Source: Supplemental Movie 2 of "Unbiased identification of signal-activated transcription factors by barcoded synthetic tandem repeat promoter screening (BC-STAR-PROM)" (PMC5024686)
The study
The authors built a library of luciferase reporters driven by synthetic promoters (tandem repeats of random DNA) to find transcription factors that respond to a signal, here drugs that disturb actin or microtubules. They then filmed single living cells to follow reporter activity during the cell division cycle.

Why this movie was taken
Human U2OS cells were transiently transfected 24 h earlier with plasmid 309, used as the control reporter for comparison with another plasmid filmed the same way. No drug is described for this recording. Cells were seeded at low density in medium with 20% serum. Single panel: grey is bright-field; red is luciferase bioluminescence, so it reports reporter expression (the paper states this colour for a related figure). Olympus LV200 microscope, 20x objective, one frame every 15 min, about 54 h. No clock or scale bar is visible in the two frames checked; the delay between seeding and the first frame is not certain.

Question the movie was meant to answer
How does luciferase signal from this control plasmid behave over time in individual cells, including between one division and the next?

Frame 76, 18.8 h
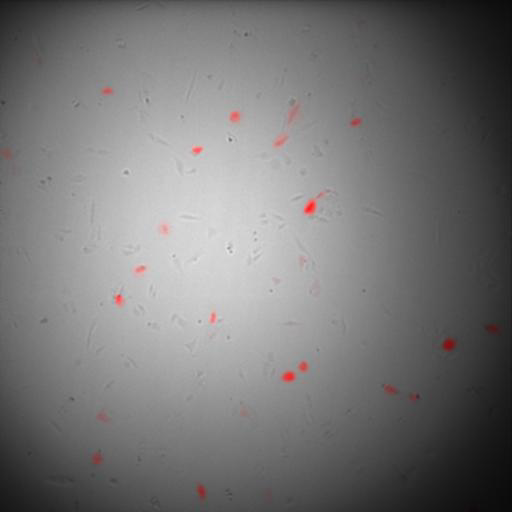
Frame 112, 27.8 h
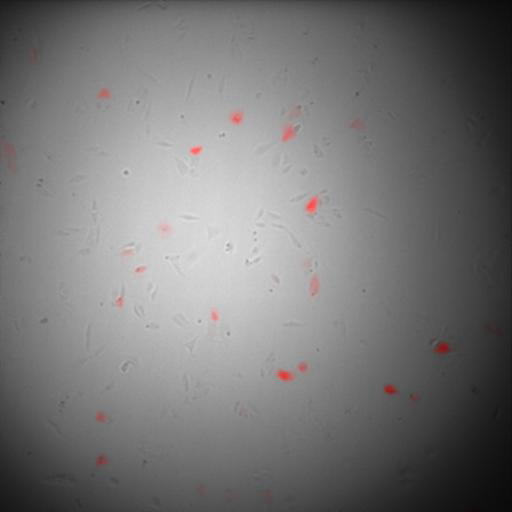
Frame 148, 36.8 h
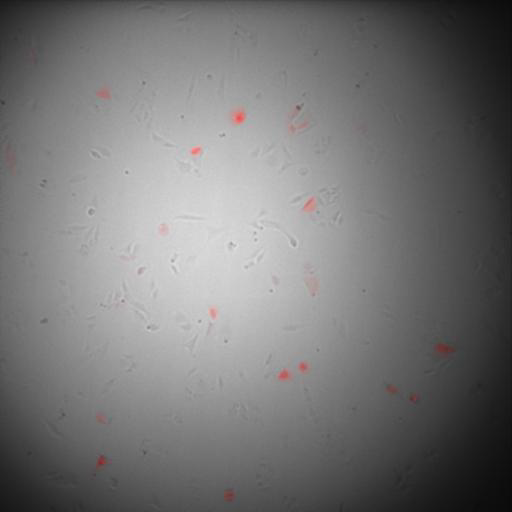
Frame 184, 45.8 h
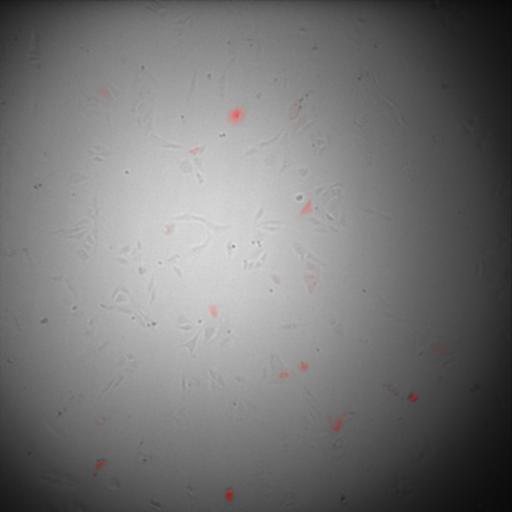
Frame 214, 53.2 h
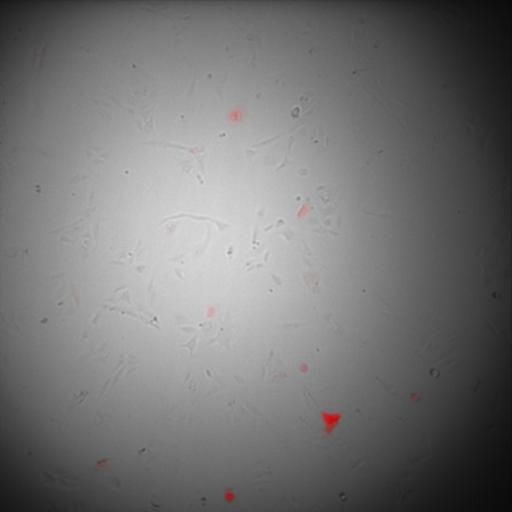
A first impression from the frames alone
A daughter-sized site silent for about 66 h after transfection becomes the dominant emitter, still rising at the end. Seen: an unlabelled cell cleaves here at 38.3 h, light first appears at 42.0 h, rises more than sixfold from 45.8 to 53.2 h while most cells fade, and ends as over half of the field's light from a broad triangular body. Established: transfected plasmid outside the nucleus can enter when the nucleus re-forms and be expressed 2 to 5 h after segregation in U2OS [PMC8776997]. Inference: plasmid survived in a non-expressing state for over 60 h, then gained access or was de-silenced. The cell looks broader than most emitters, so a failed cleavage giving one large tetraploid cell is an alternative. The 15-min record gives an onset time and a rise that could be fitted.

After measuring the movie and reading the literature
One transfected cell lights up days late
In a dish where 27 of 29 glowing sites carrying a luciferase plasmid had lit by 11.5 hours of filming and most later faded, one site that was dark for 42 hours began to glow at least 66 hours after transfection, a few hours after a cell divided there, and became the brightest object in the field; why it lit is untested.

Not testable here: where the plasmid was, and which daughter cell glows. The one timing test that could be run is weak. With that said, the observation itself is real.

Human U2OS cells carrying a control luciferase plasmid were filmed for 53 h. Of 29 glowing sites, 27 crossed threshold by 11.5 h and most later faded. One of the two late sites showed no light beyond noise until 42.0 h, then brightened for 11 h to 52% of the field's redness, or 54% after correction for uneven brightness, and was still rising. From 45.75 to 53.25 h it rose 5.6 to 6.5 fold. Apparent onset is a display limit: the first red is a compression block, and the authors applied a two-frame minimum filter.

A cell rounded at 38.25 h within about 5 px of the later emission, was a pair at 38.5 h and flattened at once. The first reader missed a second cleavage at 41 h, 20 px away, touching the later emitter. Daughters vanish into compression noise. The final body is about twice the area of other emitters and briefly had two peaks: sisters, one spread cell or a failed cleavage all remain possible.

The 3.5 to 3.75 h delay from the first cleavage fits published U2OS nuclear-entry timing, and I hold late access around division as the leading explanation, at about 45%. The evidence against is substantial. The other late site had no division detected or seen. A candidate division precedes 3.5 to 8% of control positions by 2 to 5 h, so one hit in two late sites is modest evidence. Of 110 brief rounding events at dark places, fewer than half of them true divisions by eye, only the two beside this emitter were followed by light. HeLa plasmid foci filmed up to 122.5 h never entered a nucleus. Activation of plasmid already in the nucleus is a close rival: stable reporter cells light hours after division, and Movie 1 sites dimmed and re-lit. The accelerating rise, exponent about 1.6, does not fit one fixed step with a short-lived reporter, though display values limit that.

The paper calls this plasmid smooth or constant and shows another cell. A modest caution follows: since one control-plasmid site went from dark to dominant after a nearby division, a single-cell example of that kind, such as Supplemental Fig. S7C, is weak evidence alone; the authors' 100-cell stable-line data are not affected. This is one unusually late case of a known kind.

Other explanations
1. Plasmid already nuclear but silent or below the display threshold, then activated by cell-cycle or growth state (about 35%). FOR: Movie 1 sites go dim or dark and re-light; stable SRF-luc cells, which cannot gain DNA, light about 4-6 h after division (Fig. 4C); (229,496) lit without a seen division. AGAINST: 309 is the unresponsive control, and no other 309 site did this after a division. 2. Late uptake from residual complexes or debris of dying transfected cells (about 12%). FOR: timing permits, nothing positive. AGAINST: reseeding probably removed most complexes (inference). 3. Migration of a glowing cell (under 3%): no red path reaches the site. 4. Display or compression artefact (under 2%): blocks set the apparent onset and edges, but an 11 h rise on a cell-shaped body is real light. 5. Lineage question, separate from onset: two overlapping glowing sisters, one widely spread cell, or a failed cleavage with one tetraploid cell. Double area and two transient peaks fit any of them; the pair at 38.5 h slightly favours sisters. The 41 h division as parent would give 0.75-1 h to first light, short for U2OS but near the 70 min reported in CHO. Undecided.

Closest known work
Nearest: PMC8776997 (passages opened): transfected plasmid enters the nucleus as the envelope re-forms; U2OS expression 2-5 h after segregation. Same: cell line, order, delay. Differs: filming starts right after transfection, with 68 of 662 cells unlit by 18 h; passages read contain no days-late onset. PMC10559310 (opened): about two-thirds of cytoplasmic plasmid foci persist, often over three divisions, filmed 30-122.5 h. Same: long persistence. Differs: foci never seen to enter the nucleus, which counts against the simplest mechanism here. PMC11969153 (passages opened): eGFP 70 min after division in CHO, in both daughters, 9 h filming. PMC5705778: title and opening only. Left as new: one example of strong first visible expression at 66 h or later in U2OS, after a nearby division.

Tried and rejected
Migration of a lit cell: no earlier red. Vignetting exaggerating the share: 54% after normalisation. Single synthesis step: the saturating fit collapses to a straight line. Uniqueness: rejected, 2 of 29 sites light after 20 h. Division as a general trigger of ignition: not supported (1 of 2 late emitters; 2 of 110 candidate events, both beside this emitter). Early division detector gave 2,225 mostly spurious events; the stricter one gave 178 groups, still impure, with debris and floating cells. My earlier guess of a 12% chance coincidence is replaced by the measured control. Lineage by bright-field failed within about 30 min.

